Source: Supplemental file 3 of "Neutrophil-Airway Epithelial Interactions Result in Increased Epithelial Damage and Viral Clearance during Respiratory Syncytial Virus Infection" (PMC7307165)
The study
The authors grow primary human nasal airway epithelial cells from healthy adult donors at an air-liquid interface until they are ciliated, infect them apically with GFP-tagged respiratory syncytial virus (RSV A2) or mock infect them for 24 or 72 h, then add purified human blood neutrophils from other donors to the apical side for 1 or 4 h. They examine the epithelium, the virus and the neutrophils.

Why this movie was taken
It is one of eight representative slow-motion videos (files 1 to 8) of ciliary beating in these cultures. The text does not say which condition each file shows, so infection status, infection time and presence of neutrophils are unsure here. Single greyscale panel of transmitted light, with no fluorescent marker, printed clock, label or scale bar. The methods give a 20x objective, 37°C and 198 frames per second; this file has 22 frames, and its real frame interval and pixel size are not stated.

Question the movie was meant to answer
Are there beating cilia in this field, where are they, and how do they move?

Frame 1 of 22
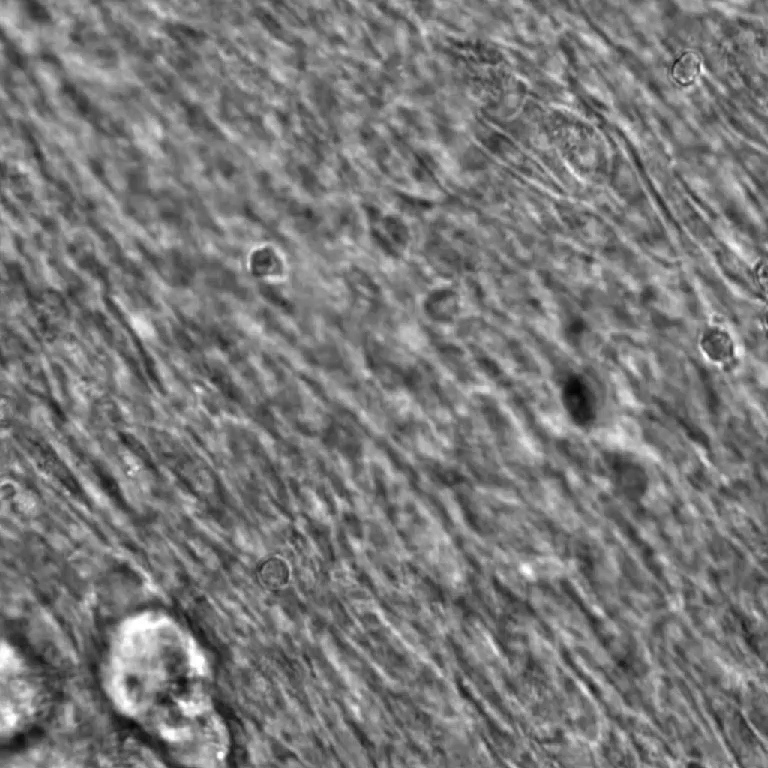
The airway epithelium here is a layer of nasal cells that, in healthy culture, includes multiciliated cells, mucus-secreting cells and basal cells. Each multiciliated cell normally carries hundreds of motile cilia about 7 µm long. Dynein arms, powered by ATP, slide the axonemal microtubules to bend each cilium, and at 37°C healthy nasal cilia typically beat around 10 times a second, moving mucus and trapped particles along. The study asks how RSV and neutrophils alter this epithelium. RSV infects ciliated cells and can damage their cilia, while neutrophils can harm or detach infected cells, but this culture's treatment is unknown.

At this moment the apical surface has a strongly aligned, fibrous texture running diagonally across most of the field. These streaks are too long and continuous to be single cilia; they are probably mucus strands drawn out in one direction, or elongated cells. Small, rounded, refractile bodies lie scattered on or above them and could be neutrophils, shed epithelial cells or debris; shape alone cannot decide. The larger bright, lobed masses at one corner are probably rounded-up cells or clumps. No ciliary tuft is resolved, and one still cannot show beating, so ciliary activity must be judged from repeated local motion or from transport of these bodies.

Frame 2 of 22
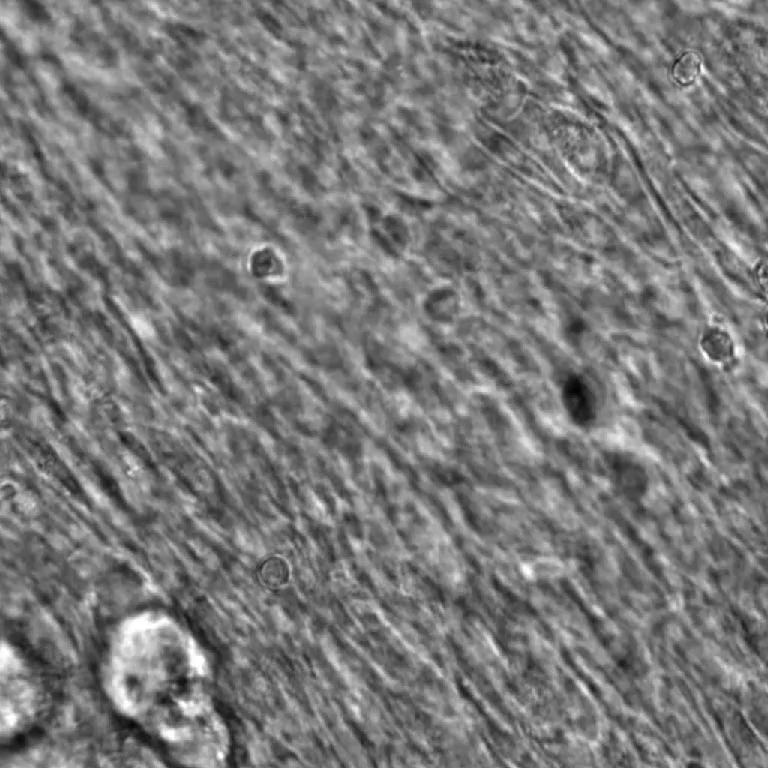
Parts of the epithelium are already active in this single step. In more than two dozen separate patches, fine apical texture changes about four times as much as the layer between them, so this is more than image noise. Most patches lie along the streaks and are about as wide as the rounded body or a little wider, the size expected of one or a few multiciliated cells. Moving cilia are the likely cause, but one step shows change and not yet a stroke. The rounded body keeps its place and the long streaks keep their course, so nothing is visibly carried along.

If neighbouring frames are really about 5 ms apart, as the stated recording rate would give, a cilium beating 10 times a second would complete only about a twentieth of its cycle here. So large a change in the patches therefore hints that the true interval is longer. Beating cilia should make these patches swing away and return in later frames, while drifting mucus would shift them one way.

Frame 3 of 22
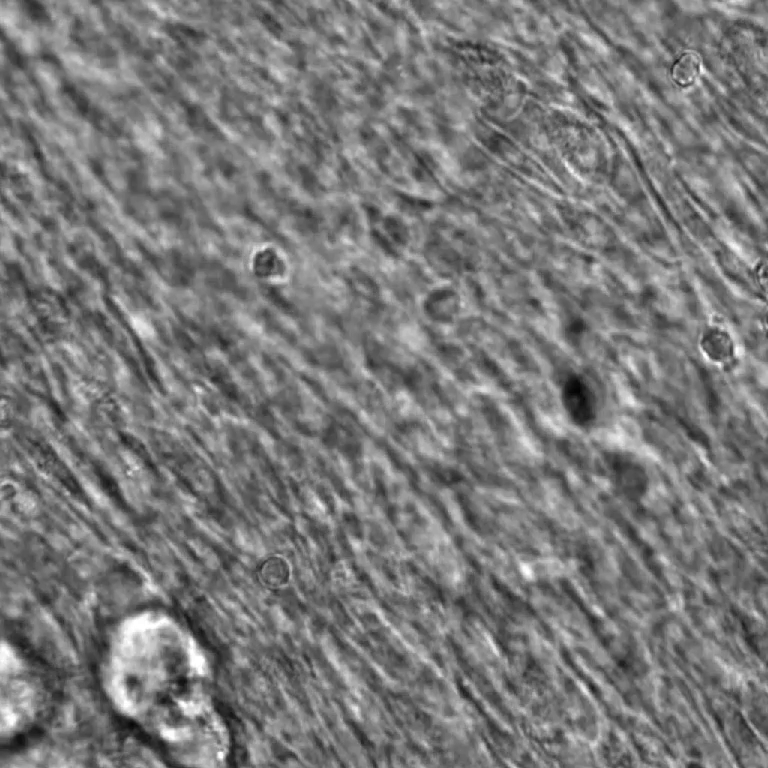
The apical patches keep moving, and the rounded body is now nudged sideways toward the neighbouring dark oval body. Its shift is roughly one-sixteenth of its width, while the streaks between patches hold their places, so this is not drift of the whole dish. The shading inside it also rearranges, which could mean rocking. The texture in the patches has moved further from its first pattern, as expected if cilia there are part-way through a swing.

If the body is a neutrophil-sized cell and the frames are about 5 ms apart, the shift is about half a micrometre, far too fast for a crawling neutrophil, which in other studies covers about 10 µm per minute. The body sits within one of the changing patches, so a passive push by cilia underneath, or by fluid they stir, is the likeliest cause. One step cannot establish beating. A return swing would favour cilia; continued travel in one direction would favour flow.

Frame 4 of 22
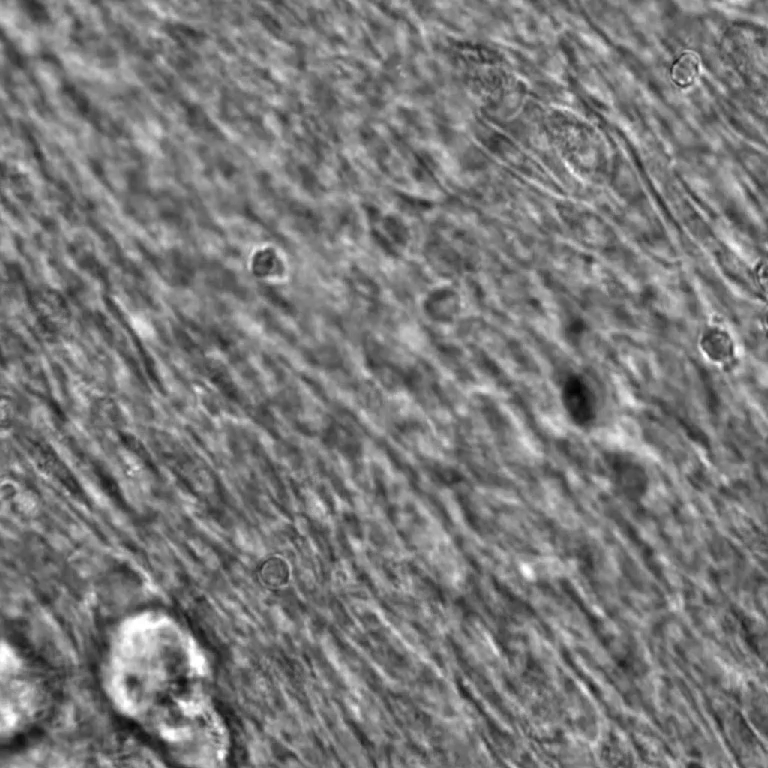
The rounded body has turned back. It shifts away from the neighbouring dark oval body by about one-thirtieth of its width, undoing roughly half of the previous push. This return is what a body rocked by cilia should show, and it already weakens steady flow as the cause. The rim facing away from the oval body moves further than the other, and the inner shading moves with it, so the body is probably tilting or deforming as well as sliding.

A small patch of texture beside the body darkens well beyond flicker, and the other patches across the layer keep changing while the streaks between them stay still. Together these suggest cilia moving at many separate sites, with the body lying on or beside one of them. Elastic recoil of a mucus tether could also bring the body back once. No shaft is resolved, and the full return to the starting position has not yet been shown.

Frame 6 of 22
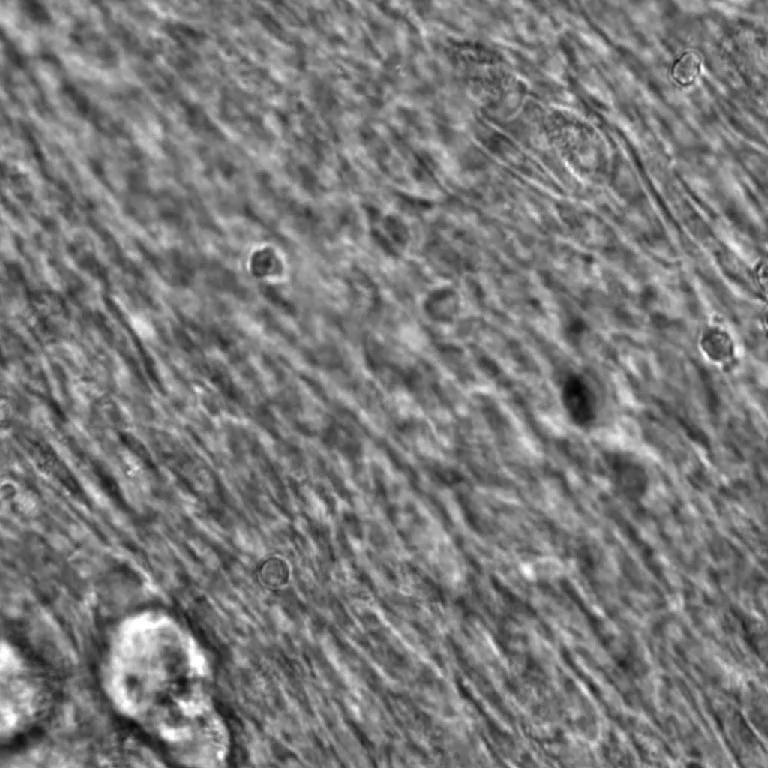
The rounded body has returned to where it started, completing one out-and-back swing. It moves another one-thirtieth of its width or so away from the dark oval body and stops close to its frame 1 position. The small dark patch beside it fades at the same time.

Across the layer, the apical patches do the same: after differing most from frame 1 at frames 3 and 4, their texture now partly resembles frame 1 again, while the strands between them never changed. Texture that swings away and back over a stationary layer is the signature of beating cilia, here in many separate ciliated cells or small groups.

The cycle takes about four to five frames. At 5 ms per frame that would be over 40 Hz, implausible for nasal cilia. A related study using the same objective, temperature and camera rate measured about 13 to 15 Hz in RSV-infected nasal cultures (PMC7406857). The frames in this file are therefore probably further apart than 5 ms.

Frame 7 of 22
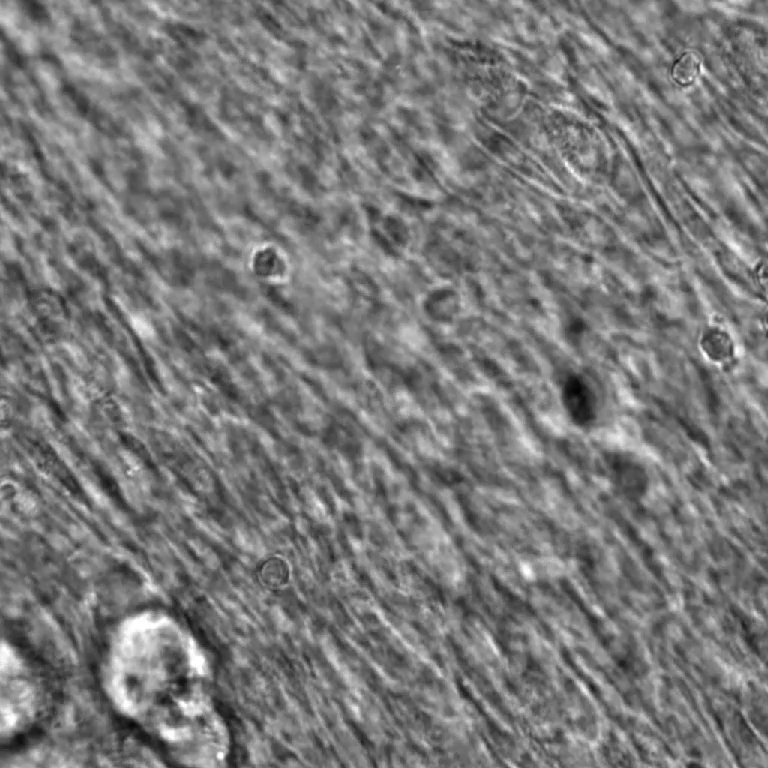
The rounded body is pushed again, starting its second swing. It jumps toward the dark oval body by roughly one-fifteenth of its width in this single step, and its dark interior and rims reach about the position they held at frame 3. A settling body or steady one-way flow would not repeat a position this closely, and a single elastic recoil would not start a new push, so a body rocked by beating cilia becomes the best explanation.

The fine texture near the ring-shaped body, the patch around the moving body and the other active patches also return toward their frame 3 pattern. Cilia there are therefore moving through a similar part of their cycle about four frames later. The long streaks and the body of the culture hold their places.

The push takes one step and the way back took about three. This could reflect a fast and a slow part of a stroke, but the frames sample each cycle too coarsely to say.

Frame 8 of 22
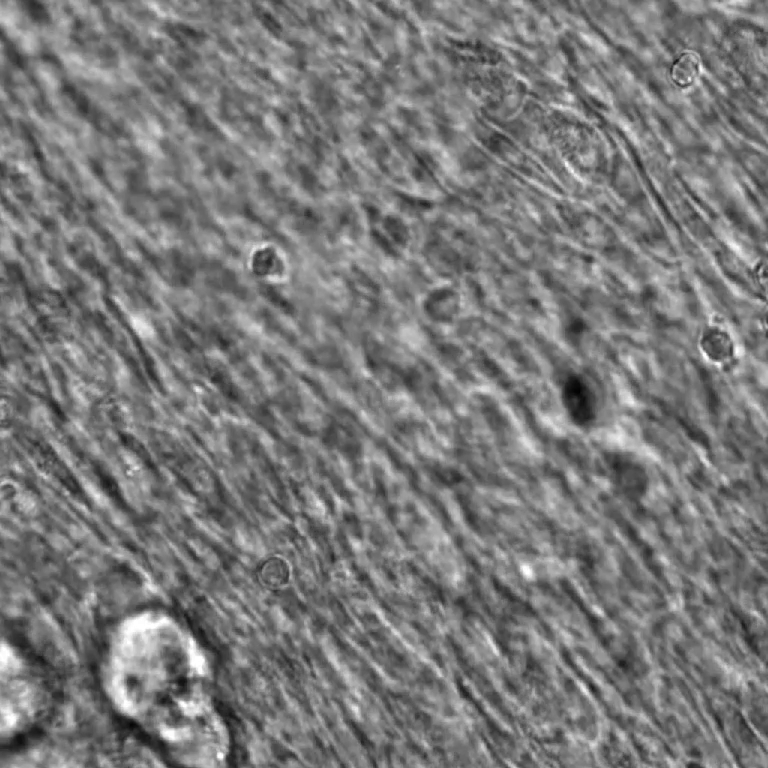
The rounded body is swinging back away from the dark oval body, by about one-twenty-fifth of its width. Its interior and both rims move the same way, the rim facing away from the oval body a little more. This repeats the step from frame 3 to frame 4, so the drive is recurring, as expected from cilia beneath or beside the body.

The fine texture near the ring-shaped body and in the other active patches now resembles its frame 4 pattern, while the long strands hold still. Several sites thus pass through similar states four frames apart. They need not be in step with each other: some patches, such as the one at the far corner opposite the large lobed masses, seem to take nearer five frames.

No single shaft can be followed, because many cilia overlap in each patch. With four to five frames per cycle the order of events is visible, but the shape of the stroke is not.

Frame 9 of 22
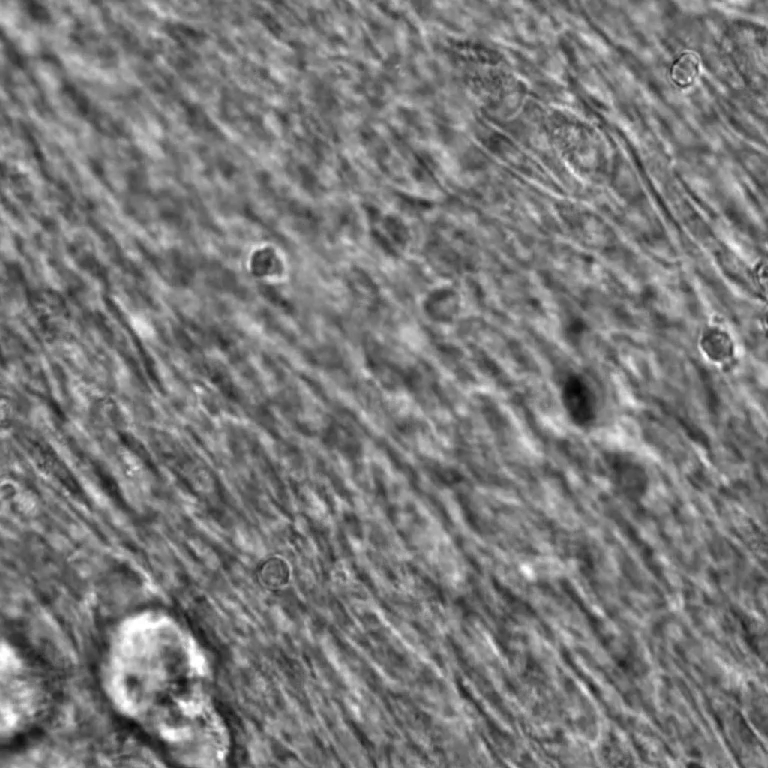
The rounded body has come back to its resting side, ending its second swing. It moves away from the dark oval body by roughly one-thirtieth of its width and stops near where it was at frames 1 and 6. The rim facing away from the oval body moves about twice as far as the other, so the body tilts or stretches slightly as it slides.

Two quick pushes toward the oval body, each followed by a slower way back, now fit a loosely held body knocked repeatedly by cilia. The second swing was shorter than the first, so the body does not copy one steady beat. It probably feels several cilia at once, plus whatever tethers it.

The texture beside the ring-shaped body changes again and resembles its pattern four frames ago, and the other active patches do likewise. Ciliary activity is therefore spread over the field in many small patches, with quiet layer between them and no sheet-wide transport.

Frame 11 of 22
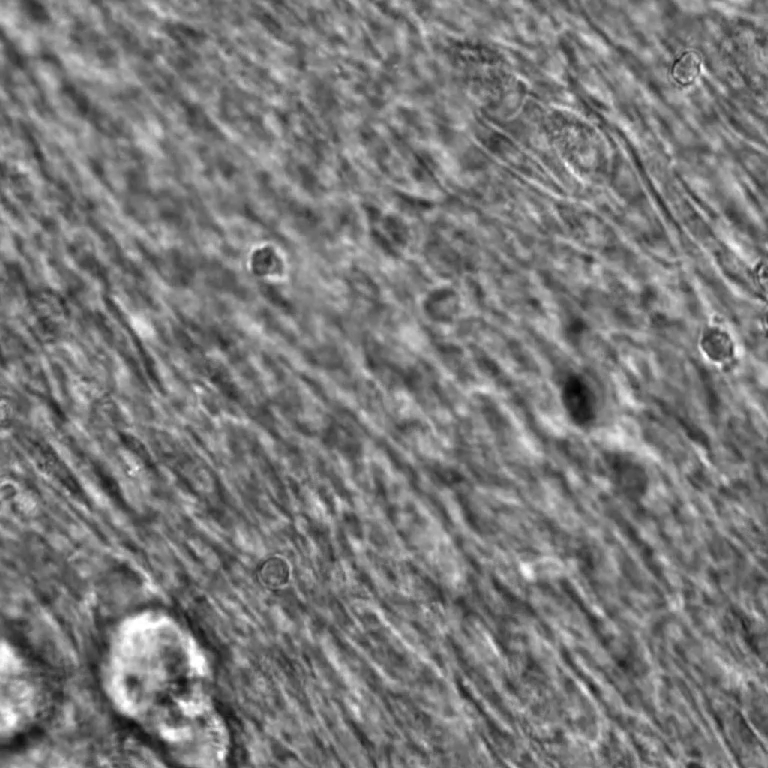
The cilia keep beating across the layer while the rounded body makes only a weak swing. Over two frames the body creeps toward the dark oval body and partly back, by a fiftieth of its width or so, and its darkest spot shifts a little further, so it mainly tilts in place. The push on it was smaller this time, perhaps because the cilia around it are out of step, or because a mucus tether limits it.

The fine texture beside the ring-shaped body rearranges in both steps and again resembles its pattern four to five frames earlier, as expected if cilia bend there over a stationary cell. Other patches continue the same way. In the far corner opposite the large lobed masses, a second refractile rounded body swings back by about one-thirtieth of its width, having moved the other way by frame 9, with the texture around it in a similar rhythm. Cilia there probably rock it too. The layer between patches shows no movement or transport.

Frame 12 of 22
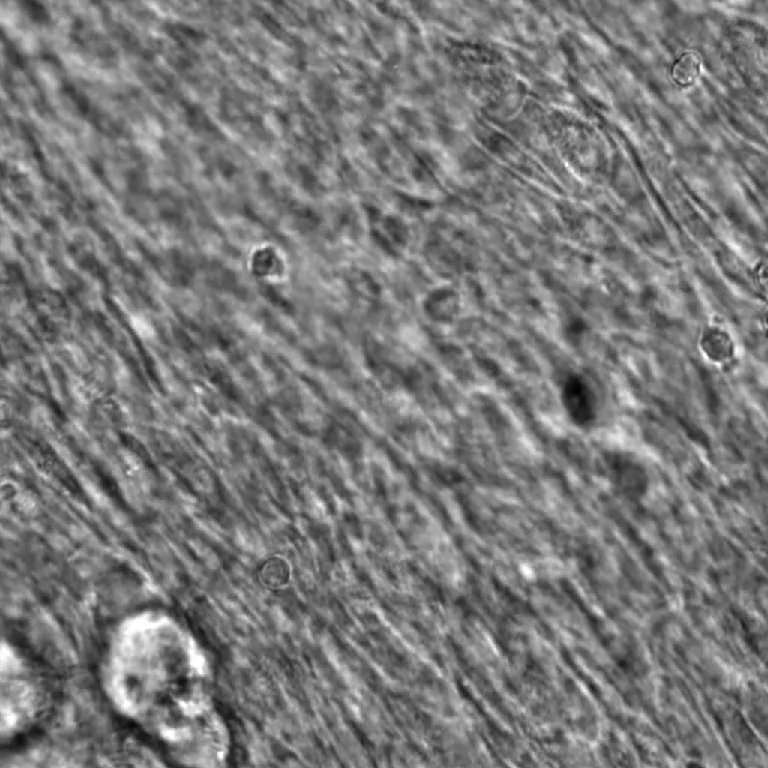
The cilia continue to beat while the rounded body is almost at rest. Its rims shift toward the dark oval body by about a sixtieth of its width or less, and the dark spot inside barely moves. Cilia beneath it could be pushing against each other, or a mucus tether could be holding it; a pause this short cannot separate these.

Beside the ring-shaped body the fine texture changes again, its bright flecks dimming and its short dark streaks rearranging, while the long strands stay fixed. The small patch next to the rounded body is dark again, as it was about four and eight frames ago, so cilia probably still move there even though the body hardly responds. The body is therefore an imperfect reporter of the beat, and the texture of the patches is the better one. Patches return at four, five or six frames, as expected of separate, unsynchronised ciliated cells. The rest of the layer shows no transport.

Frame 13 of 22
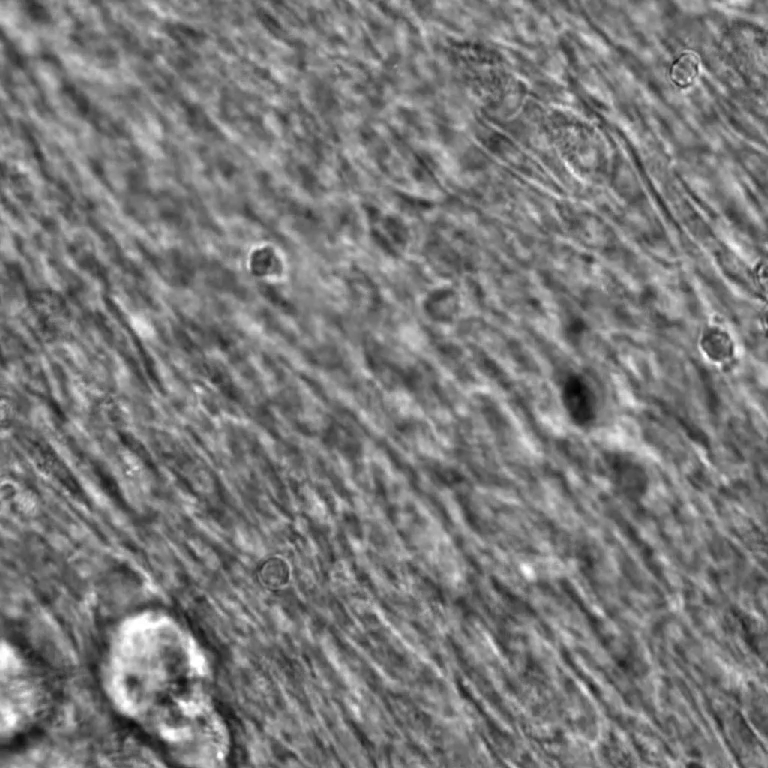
The rounded body swings away from the dark oval body again, so its rest was a pause. Its dark interior and the rim facing away from the oval body shift by about one-twenty-fourth of its width, while the other rim moves about half as far, the same tilt or stretch seen in earlier swings. A mucus tether already at its limit, which I offered for the stall, is now less likely.

The small dark patch beside the body fades at the same time, completing another of its four-frame cycles, and the ciliated patches across the layer resemble their pattern four to five frames earlier. The refractile body in the far corner also moves back toward the side it held at frame 9. The body, its neighbouring patch and distant patches are thus all driven repeatedly on a similar timescale, which beating cilia explain best. The long strands stay put, so each motion remains local.

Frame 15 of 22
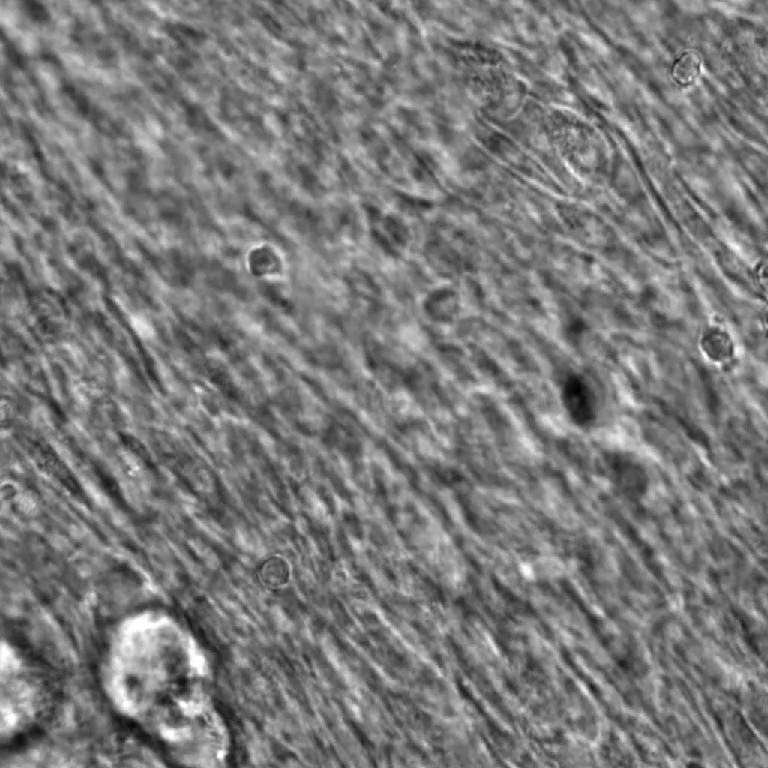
The rounded body tips further away from the dark oval body. It is still for one step, then the rim facing away from the oval body moves by about one-twenty-fifth of the body's width while the other rim barely moves, so the body broadens slightly. Its darkest spot shifts several times further and a pale fleck appears inside. Tipping, rolling or stretching fits this better than sliding. Its swings vary in size and length, as expected if several cilia out of step, and perhaps a mucus tether, act on it together.

The small patch beside the body darkens strongly in the second step, its fourth such darkening at about four-frame spacing, so the cilia next to the body keep a steadier rhythm than the body itself. The fine texture beside the ring-shaped body rearranges again and repeats its pattern of four frames ago, while the long strands stay fixed. Beating continues in many patches, though no shaft is resolved.

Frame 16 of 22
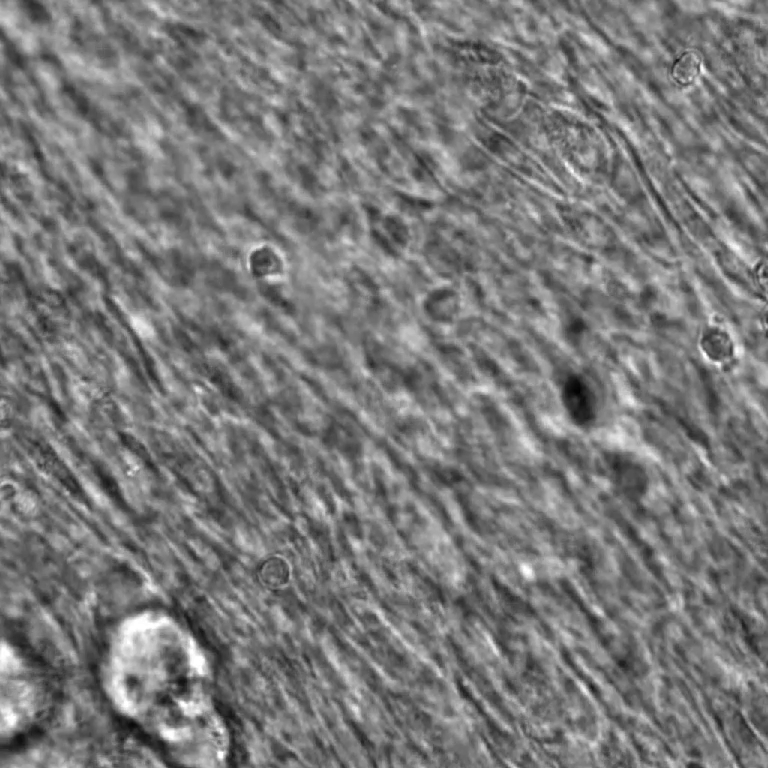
The rounded body has turned back toward the dark oval body. The rim that tipped outward recovers by about one-fortieth of the body's width, the other rim and the dark spot follow by less, and the pale fleck inside remains. The force on it has alternated repeatedly so far, most simply because cilia beneath or beside it beat.

The small dark patch beside it begins to lighten, and beside the ring-shaped body bright flecks dim and short streaks rearrange again. Both repeat what they did about four frames earlier. The body's own reversals are spaced less evenly, so it gives no beat frequency, but the patches do give a period in frames: about four to five. If the cilia beat at the 13 to 15 Hz reported for related cultures (PMC7406857), successive frames are roughly 15 to 18 ms apart. That conversion is a guess, because the file's true interval is unknown.

